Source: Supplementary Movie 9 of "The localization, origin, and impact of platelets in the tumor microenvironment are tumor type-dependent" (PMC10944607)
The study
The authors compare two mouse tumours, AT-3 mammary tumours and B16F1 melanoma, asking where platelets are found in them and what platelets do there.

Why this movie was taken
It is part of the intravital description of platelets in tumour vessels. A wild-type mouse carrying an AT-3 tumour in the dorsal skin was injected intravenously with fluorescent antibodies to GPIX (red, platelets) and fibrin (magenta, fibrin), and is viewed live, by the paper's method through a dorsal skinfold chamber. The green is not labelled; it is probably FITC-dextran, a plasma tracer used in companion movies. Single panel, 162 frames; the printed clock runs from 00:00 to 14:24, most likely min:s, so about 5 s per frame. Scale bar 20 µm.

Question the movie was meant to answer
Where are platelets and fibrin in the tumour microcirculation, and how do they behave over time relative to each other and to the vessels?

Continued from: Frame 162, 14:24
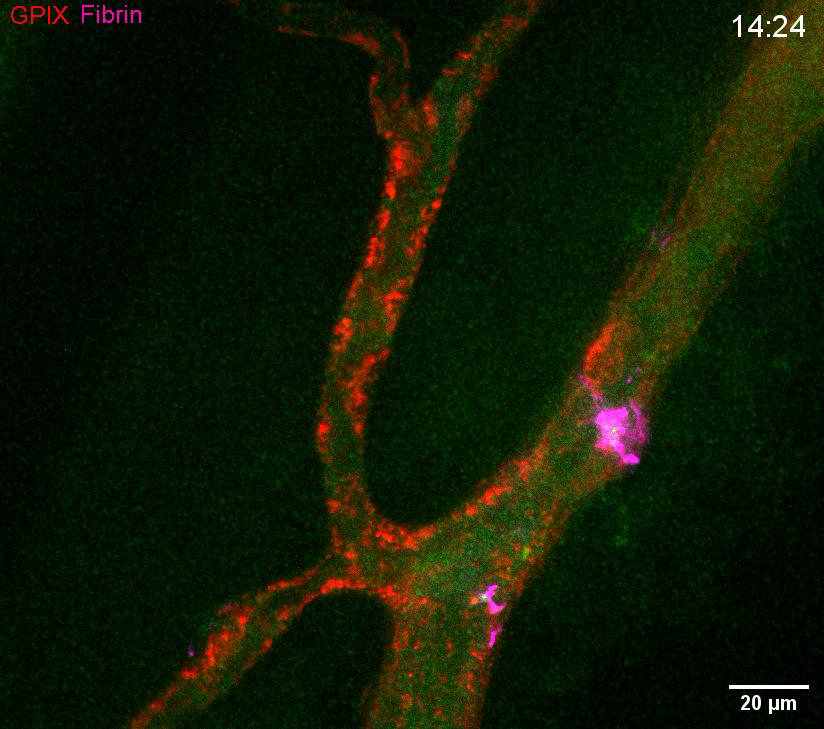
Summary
Blood platelets (GPIX) normally circulate without sticking, whereas fibrin forms where thrombin cleaves fibrinogen. In these AT-3 tumour vessels, platelets coat the endothelium as small puncta and groups from 00:00 to 14:24, most stably along the narrower branch and inner corner. Fibrin is focal: a mass about 13 µm across on one wall of the wider vessel, a strand to the opposite wall, and pieces near the junction. Walls, platelets and fibrin drift together by about 13 µm, mostly before 06:21, so this is tissue motion, not crawling.

One vessel behaves differently. In the bulging side branch, GPIX rises from 00:00 to 09:55, reaching about 1.5 times the narrower branch's signal after starting equal to it, though part of the rise may be depth. At 10:01 its dense centre clears within one 5-second step, and a wedge in its neck and a 15 µm mass at its mouth appear; both are gone by 10:12, with about a third of the branch's GPIX. A second, smaller loss follows at 13:09. A loose platelet aggregate probably embolized toward the wide vessel. Contact with the fibrin strand fluctuates without building, and probable plasma tracer still fills the lumens. Stable wall adhesion, shedding from one branch and older anchored fibrin is the likeliest reading.

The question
The movie answers this partly. Location is clear at 00:00, 01:52, 06:21 and 14:24: platelets line much of the vessel wall, while fibrin occupies a few sites, with limited contact at the strand's wall end and the junction. Platelets never build a visible cap over the fibrin core, and no occluding thrombus forms. This is compatible with work on injured mouse vessels, where a fibrin network over a stabilised thrombus was proposed to limit further platelet activation [PMC3681659], but the movie does not test that. Over time the two part ways: fibrin stays put, while platelets accumulate in and are lost from the side branch, away from the main fibrin mass. In the study's tumour-free movie bright GPIX spots seldom stay in place to the next image, about 11 s later, whereas most do here, although the imaging conditions appear to differ. The movie cannot establish what formed first, whether platelets are activated, how fast blood flows, or whether one vessel field represents the tumour.

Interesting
1. The side branch sheds platelets suddenly at 10:01 while neighbouring vessels keep their pattern, and a smaller body may have travelled along the inner corner at about 2 µm per second at 08:03–08:14. Confidence is high that the 10:01 shift was real, moderate that it was embolization toward the wide vessel, and low for the 08:03 path. Faster volumetric imaging with a flow tracer, with and without P2Y12 or αIIbβ3 blockade, would test this.

2. Faint fibrin specks lie at or just outside the GPIX-lined edge of that same side branch throughout. Fibrinogen leaking from a permeable vessel might clot there, and the same damaged wall might hold platelets loosely. Confidence is low, because the wall itself is unlabelled. Z-stacks with CD31, a leak tracer and thrombin inhibition would help.

3. Platelet puncta are sharper and denser in the narrower branch than in the wide vessel beyond the fibrin mass, where GPIX forms smoother streaks. Local shear or endothelial von Willebrand factor could differ. Confidence is moderate in the pattern, low in the cause, since depth differs. Matched-depth stacks with flow measurement, von Willebrand factor staining, GPIbα blockade and an isotype-antibody control would test it.

